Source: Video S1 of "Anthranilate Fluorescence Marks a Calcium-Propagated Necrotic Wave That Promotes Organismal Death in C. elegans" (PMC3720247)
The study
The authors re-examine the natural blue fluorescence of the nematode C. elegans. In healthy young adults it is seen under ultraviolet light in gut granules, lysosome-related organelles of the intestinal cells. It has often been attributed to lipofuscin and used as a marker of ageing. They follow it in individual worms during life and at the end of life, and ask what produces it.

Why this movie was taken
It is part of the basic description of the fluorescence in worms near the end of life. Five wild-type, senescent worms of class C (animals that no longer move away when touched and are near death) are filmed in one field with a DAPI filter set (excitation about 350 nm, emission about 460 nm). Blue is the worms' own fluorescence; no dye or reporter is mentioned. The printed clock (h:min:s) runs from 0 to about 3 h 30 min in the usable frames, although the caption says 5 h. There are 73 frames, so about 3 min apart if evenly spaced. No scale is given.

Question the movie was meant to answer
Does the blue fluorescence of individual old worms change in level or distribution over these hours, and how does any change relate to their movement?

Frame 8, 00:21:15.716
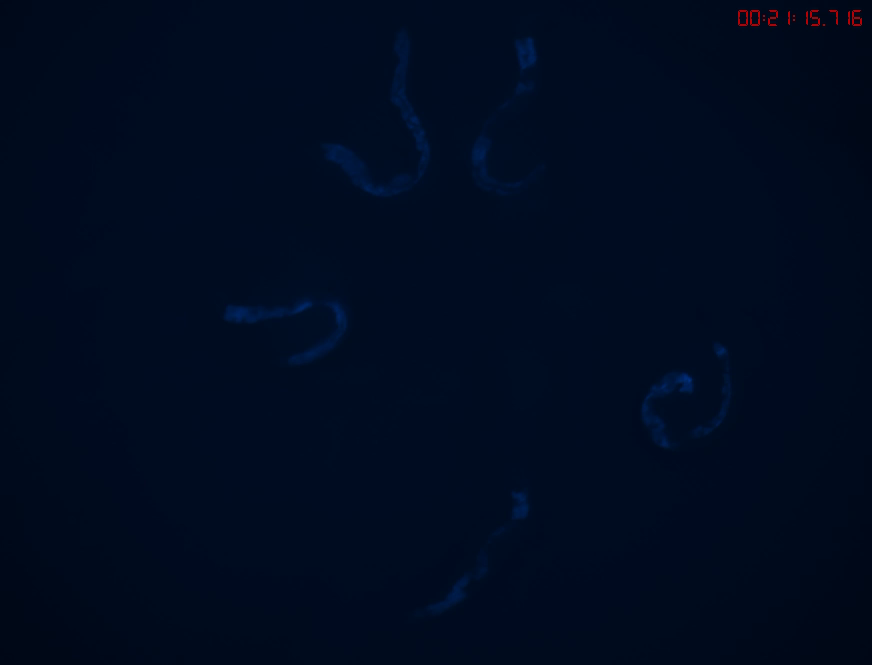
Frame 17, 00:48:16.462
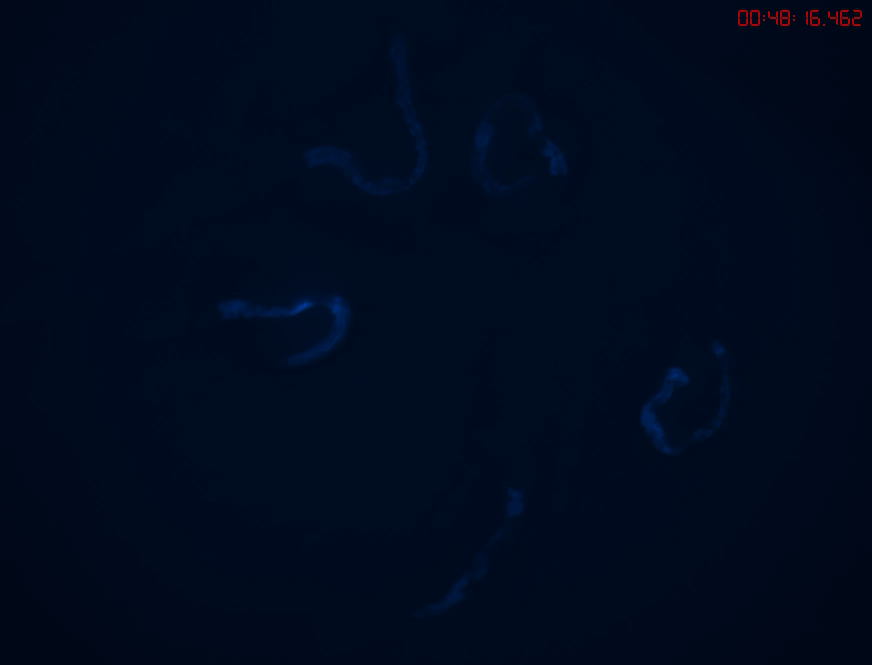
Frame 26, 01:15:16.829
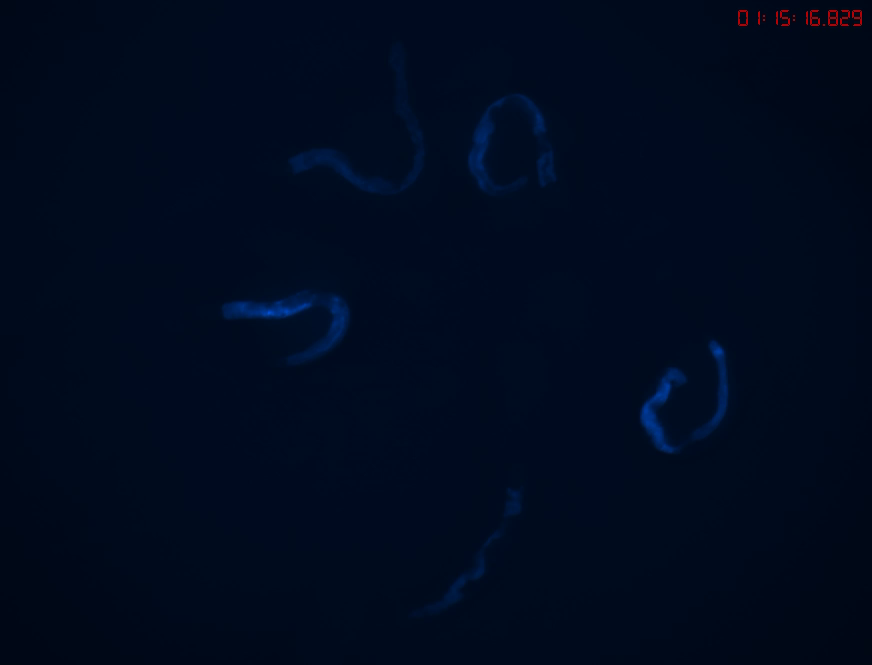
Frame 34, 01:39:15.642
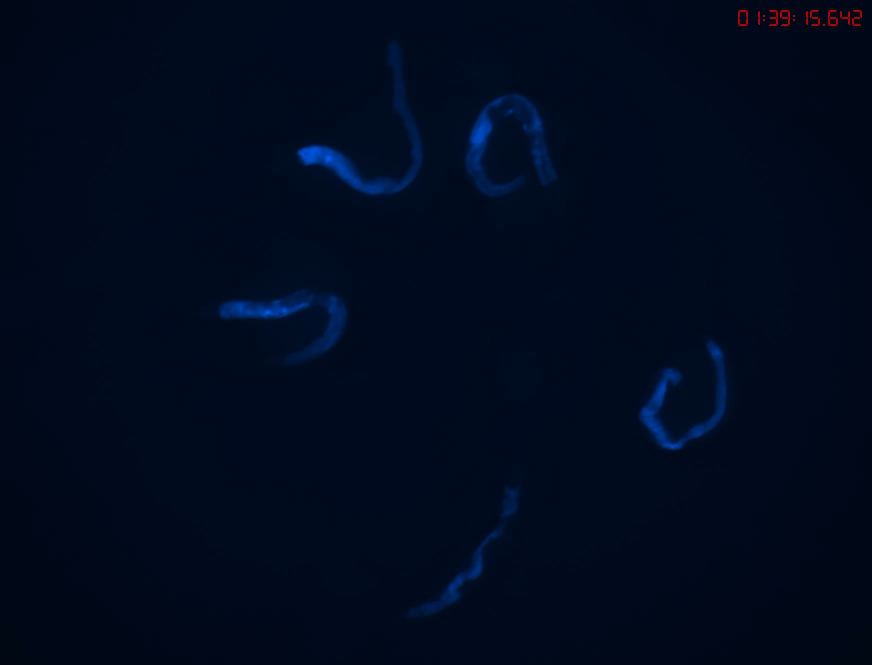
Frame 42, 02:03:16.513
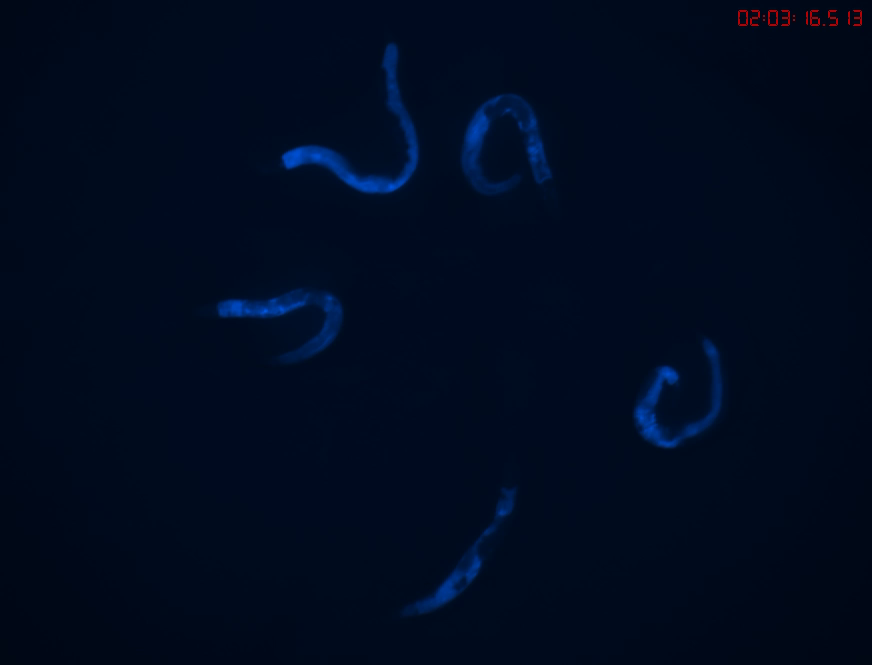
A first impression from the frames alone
Each gut undergoes one self-timed burst of fluorescence near the end of movement, not a gradual rise. Seen: all five guts are dim and fading at first. Each then brightens several-fold over tens of minutes at its own time: left about 27-30 min, far-right about 42-48 min, looped about 1 h 05 min, uppermost and lowest about 1 h 10 min. Each remains bright to the end. Unaffected neighbours in the same field serve as lamp controls. Active bending largely ceases around each rise. Inference: a rise this fast fits unquenching or release of stored fluorophore from acidic gut granules as gut cells die, not slow lipofuscin build-up. This would undermine blue fluorescence as a graded marker of ageing.

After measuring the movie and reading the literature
Dying worms' guts light up at death
Five of five very old worms filmed together brightened four- to nine-fold in blue at their own times as their last movements died away, which is the "death fluorescence" that the source paper itself reports and explains.

The movie cannot test cause: it has no granule marker, touch test or unlit control. What it shows is clear. Five of five old worms start dim and granular, and each then brightens at its own time. Left reaches 10% of its rise first (45 min), then right (54), looped (69), and upper and low (78). Gains are 4.4- to 8.6-fold over each minimum, or 3.7- to 5.2-fold over the start. Four fade first at similar rates while left is already gaining, background does not rise and there is almost no saturation, so the lamp is not the cause. The early fade is probably photobleaching.

Some measurements go against the reader's wording. The rise takes about 54 to 138 minutes from 10 to 90%, and two of five worms rise in two steps. In four of five, small movements continue until 52-83% of the rise is complete; in left they end at 11%. In none does detected movement outlast the rise. So light and stillness arrive together over one to two hours, which fits the paper's own figure.

The explanation, release or unquenching of fluorophore from acidic gut granules as gut cells die, is right in substance and is the paper's result. The text cites this video for a sudden rise of about 400% beginning about 2 hours before death. Fig. 2C plots 47 worms and Fig. 2B appears to show our uppermost worm (by eye). Worms without gut granules do not show the burst when killed with heat, though a small blue rise remains after freeze-thaw. Worms unable to make anthranilate, but refilled with it, burst normally. Uranin in the granules bursts too. Dequenching remains the authors' proposal. The rise repeats in two of two young wild-type death movies and is absent in the one inx-16 control.

That blue light is a poor graded marker of ageing is in the source (legend) and was supported by a 2016 study. Here a clean front-to-back wave appears in one of five worms, but varied order in old-age deaths is also published.

One caution remains. All five onsets fall close together, in worms that usually die within 24 hours. Imaging light may hasten death, or dying worms were chosen; one field cannot decide. The finding is real, correctly read and already reported.

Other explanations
Lamp, exposure or display change: about 1%; four worms fade while one rises and background does not rise.
Focus or overlap as main cause: under 3%; upper and low lie extended and still rise about 8x. No z-stack exists, so not formally excluded.
Slow lipofuscin build-up: under 2%; wrong timescale, and oxidative stress does not raise blue fluorescence (Fig. 1C-F).
New synthesis of fluorophore: about 5%; argued against by the refilled tdo-2(RNAi) worms.
UV light hastening or synchronising death (would set the timing, not replace necrosis): about 25%. For: five onsets lie within about 50 min (minima 24-60 min, 10% times 45-78 min), although class C worms usually die within 24 h. Against: it is one field, late class C worms may have been chosen, and death was also followed at 15-30 min intervals. Needs an unilluminated control, which cannot be run here.
Early fading is photobleaching rather than loss of granule content: about 75%; four worms fade at similar rates, and background falls too.

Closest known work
Nearest: PMC3720247 (source, opened): same movie, same observation, same explanation, with the tests the reader asked for (alignment to last movement, glo-1, acute killing, spectra). Nothing in the reader's finding is left as new.
PMC4931842 (opened by keyword): individuals followed to death; blue chiefly signals incipient or recent demise. Same conclusion on the marker; differs in finding that whole-body peak blue rises slightly with age.
PMC5863043 (opened by keyword): contraction precedes and is coupled to death fluorescence; in old-age deaths only 46% of fluorescence waves run front to back, with posterior-first, middle-first and complex forms. Covers the varied gut order seen here.
PMC3735983 (opened by keyword): review by source authors, same burst and possible dequenching.
PMC6718543 (found in a check, not opened): uses death-associated fluorescence to score time of death.

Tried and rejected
Lamp, exposure and saturation as causes: rejected. Threshold choice: onset and half-times are stable from 4 to 15, but fold gain and left's 90% time are not. First movement analysis failed and was rerun; its automatic last-movement times for looped, right and low (frame 69) are a field-wide blip and were replaced by my reading. Fifth-by-fifth timing for looped was discarded because the mask closed on itself (path 72); in other worms the first fifth includes non-gut head, so gut order rests mainly on checks. Touch response, z-stacks, unilluminated worms and post-death fade cannot be tested here.

